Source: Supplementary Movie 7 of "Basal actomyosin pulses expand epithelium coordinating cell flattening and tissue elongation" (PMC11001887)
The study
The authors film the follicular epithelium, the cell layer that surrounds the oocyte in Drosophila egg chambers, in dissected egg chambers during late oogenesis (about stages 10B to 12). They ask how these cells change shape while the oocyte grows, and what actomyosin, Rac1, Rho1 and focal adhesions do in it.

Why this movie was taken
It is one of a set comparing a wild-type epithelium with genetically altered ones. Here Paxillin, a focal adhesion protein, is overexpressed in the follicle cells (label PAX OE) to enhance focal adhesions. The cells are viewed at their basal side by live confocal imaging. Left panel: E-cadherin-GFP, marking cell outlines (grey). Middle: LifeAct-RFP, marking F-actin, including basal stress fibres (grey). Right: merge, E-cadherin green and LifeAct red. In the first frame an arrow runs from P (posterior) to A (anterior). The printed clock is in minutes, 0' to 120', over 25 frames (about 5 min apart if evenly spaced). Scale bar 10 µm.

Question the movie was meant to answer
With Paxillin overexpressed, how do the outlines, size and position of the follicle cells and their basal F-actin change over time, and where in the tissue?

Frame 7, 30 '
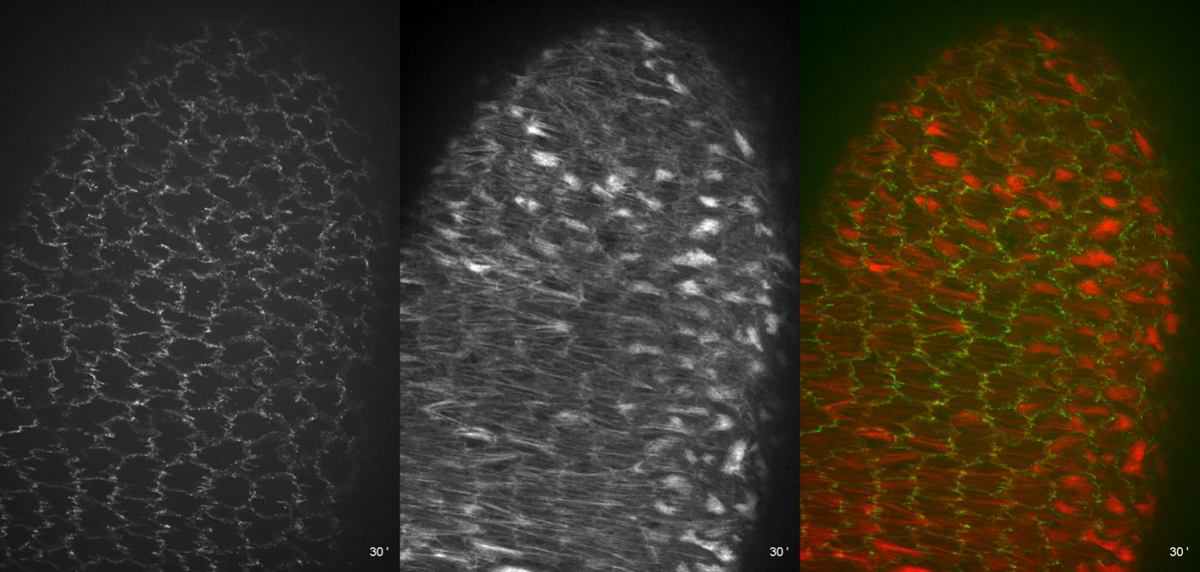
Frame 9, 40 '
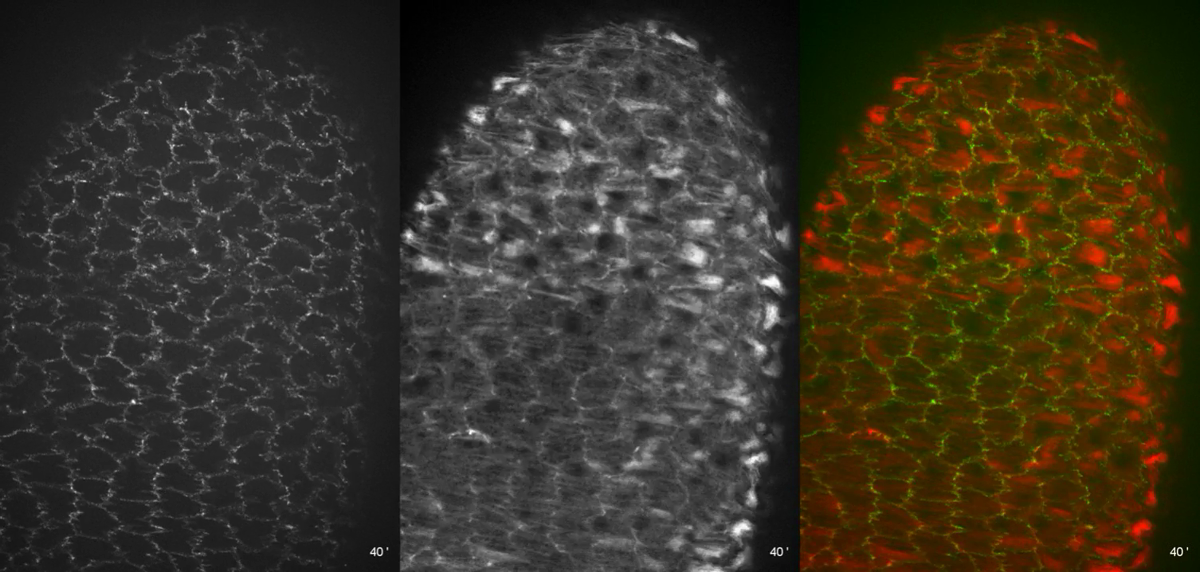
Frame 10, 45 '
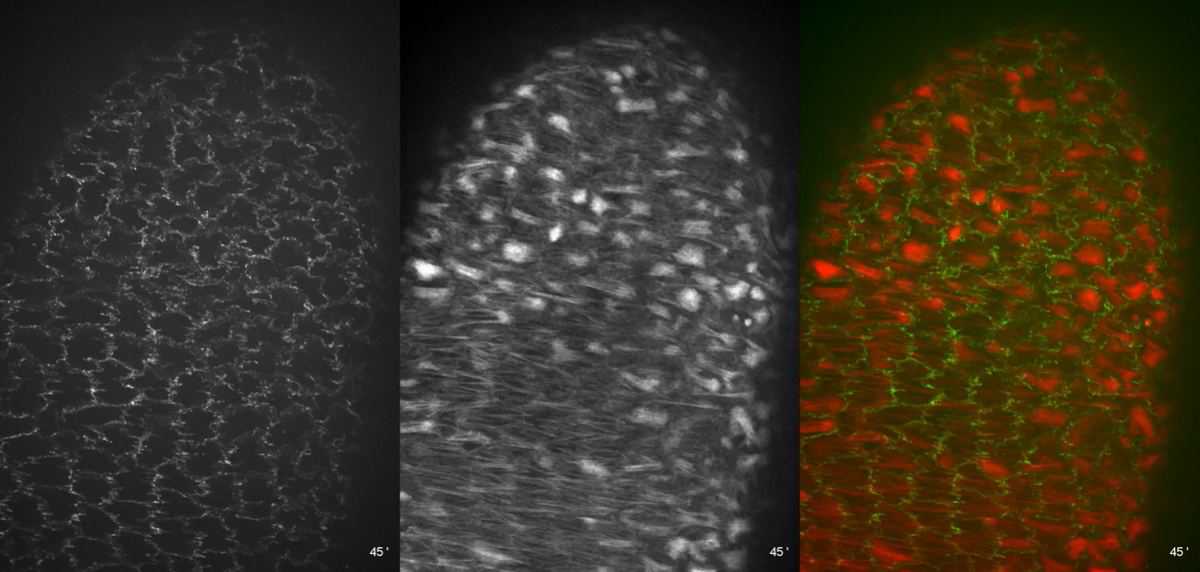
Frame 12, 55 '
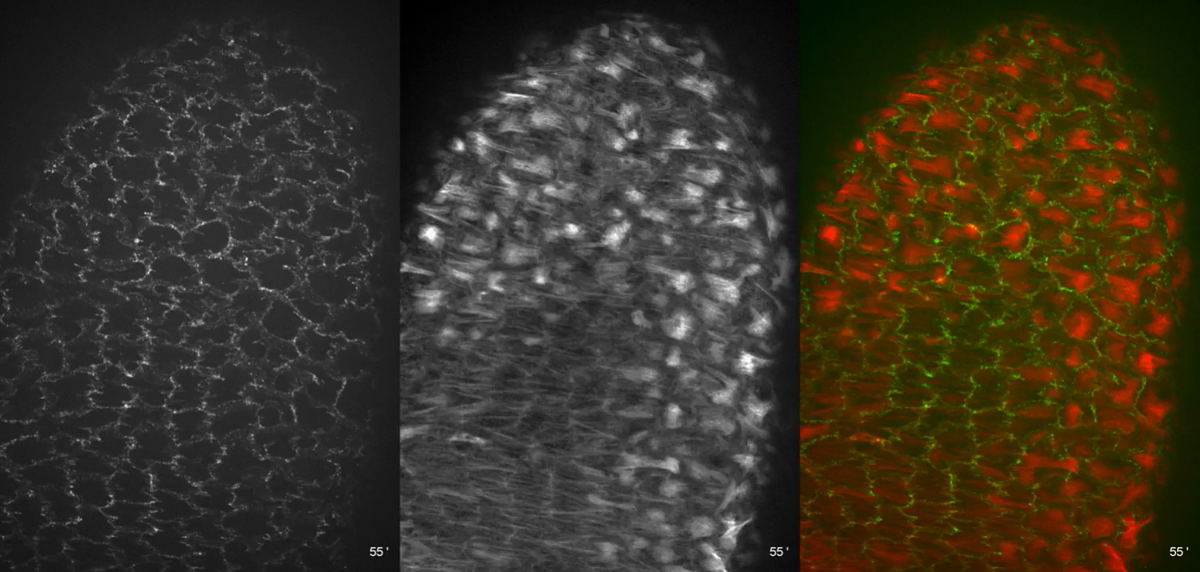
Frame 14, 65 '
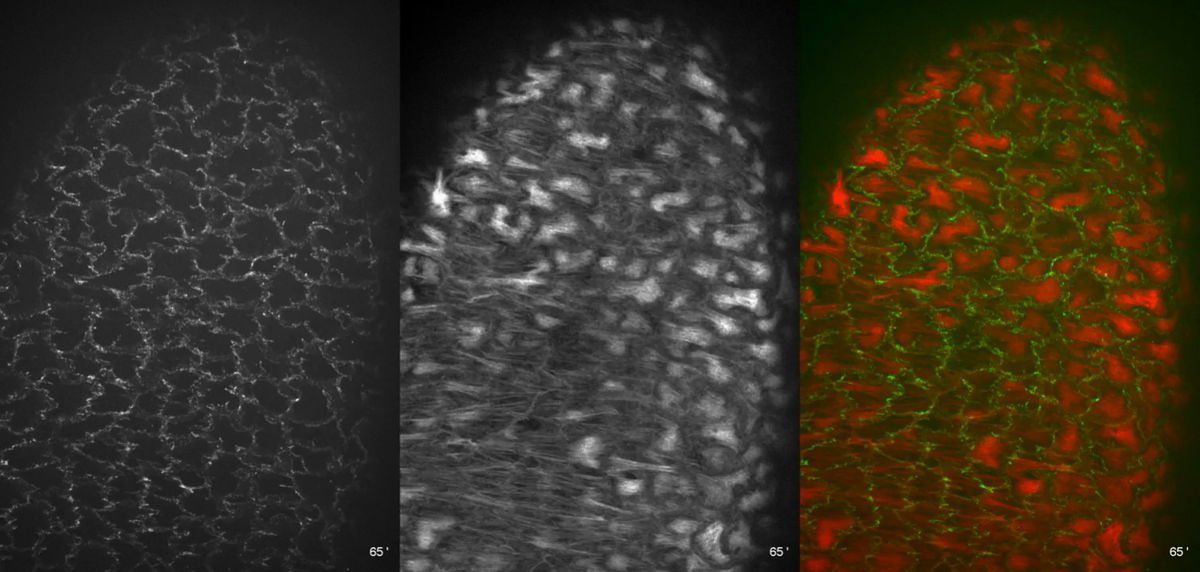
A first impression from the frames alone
Tissue-spanning fibres give way to one actin block per cell in a regional order. Patches appear posteriorly at 20-25' and spread through the posterior and flanks. Well-ordered separate blocks fill one anterior flank by 75-80', and most anterior cells have a block by 100'. Tracked motion in the notes is too small to explain the inward spread by transport. Single patches meanwhile flicker out of phase, so the slow domain change and the fast cell cycle look like two layers of control. My notes say blocks also form in wild type and Talin knockdown, so this is probably a normal step. Long fibres partly return at 105-110', so it is reversible.

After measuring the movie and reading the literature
Cell-by-cell actin blocks follow the known expansion wave
In one fly egg chamber with extra Paxillin, the aligned actin fibres under the cells gather into one central clump per cell, first at the back and along one side and last in the front middle, which matches the tissue expansion wave that the paper already describes.

What cannot be tested comes first. There are no depth stacks or laser cuts for this egg chamber, so whether fibres cross cell borders is unknown, and a single plane through a curved surface may contribute to the order. Onset does follow distance from the edge (Spearman 0.61).

Before the wave each follicle cell carries parallel basal stress fibres aligned with its neighbours'. In this one chamber, 68 of 86 tracked points change from borders as bright as cell interiors to darker borders by 75-85 minutes, against 25 of 86 with displaced outlines. By 60 minutes the change has reached 32 of 34 posterior and 16 of 16 right-flank points, but 1 of 20 in the anterior left and centre. Six flank points already had clumps at the start. Onset is spatially clustered (Moran's I 0.50, shuffles at most 0.21), and tissue movement is too small to carry it. It is flank-to-centre as much as posterior-to-anterior: the image axis alone gives 0.17-0.20, not significant.

Parts of the claim fall away. The bundles mostly lie inside outlines, and the paper describes stress fibres with adhesions at both ends. The return of long fibres sits in frames smeared by compression. The fast flicker cannot be timed at five-minute sampling.

Blocks also appear by eye in wild type, in Movie 3 and at the rim in Talin RNAi, but not in Rac1DN or Rho1DN. That fits a normal step needing Rac1 and Rho1, and argues against curvature alone, since those curved tissues show no rim rise. My border measure, however, repeats in none of these four matched movies, because bright border actin defeats it in wild type (7 of 56) and Talin RNAi (4 of 81).

The source paper already explains the finding. D-V actomyosin is lost in ruffling and returns as medial-basal pulses; the wave starts posteriorly, runs along the dorsal flanks and spares the dorsal centre. Its supplement shows Paxillin-overexpressing cells going from fibres to patches to dark-bordered blocks, and the cartoons draw one block per cell. The suggested laser test is reported in the text: spreading networks no longer show tension along the fibres. Earlier static work saw basal filaments condense and re-form from stage 10b to 12, in a different order.

What is left is a numeric onset map from one movie, and a weak lead that blocks under excess Paxillin lack the wild-type rim. The cause in this sample is untested.

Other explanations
1. Single confocal plane on a curved surface. About 30% as a contributor to the order, under 10% as the whole. For: onset follows edge distance (0.61-0.72); plane set about 1 um inside the basal surface; Talin RNAi also starts at the rim; focus jumps at frames 2 and 9. Against: Rac1DN and Rho1DN rims show no rise (1.53 to 1.46; 1.32 to 1.25) on curved tissue; blocks later fill the interior. Needed test, z-stacks, cannot be run.
2. Paxillin-specific. About 10% for the existence of blocks: WT and Talin RNAi have them. Strength is raised in the paper's plot.
3. Compression or bleaching. Rejected for frames 5-18; serious from frame 19.
4. Inward carriage by tissue flow. About 5% (44 px median displacement).
5. Loss of a supracellular link. Cannot tell; darker borders are also expected if actin only gathers centrally.

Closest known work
Nearest: PMC11001887 (source, opened): same process, regional order and genotype; left as new is only a numeric onset map from one movie.
PMC6852995 (opened): basal microfilaments condense in S10b, crescent/fan shapes in S11, new parallel pattern in S12. Same kind of state change; differs in order (dorsal centripetal cells first, then toward the posterior) and is static.
PMC7174421 (opened, a check, abstract and introduction only): basal supracellular network via filopodia from stress fibres entering neighbours, Cdc42-dependent. Bears on 'tissue-spanning'; passages read do not show its loss.
PMC5399299 (opened): Paxillin overexpression raises basal Rho1, myosin intensity and oscillation at S9-10; no wave.
PMC7263567, PMC4759631: abstracts only, not opened.

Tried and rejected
Whole-tissue blob/fine ratio after frame 18 (compression). Block count. Border ratio as a cross-genotype measure (junctional F-actin). Pure posterior-anterior order over all points (0.17-0.20, n.s.). Return of long fibres. Bleaching, saturation. Correction to my first draft: checks are Talin RNAi, Rac1DN and Rho1DN (labels); I had shifted them, so the first reader's note that blocks form in Talin knockdown is right.

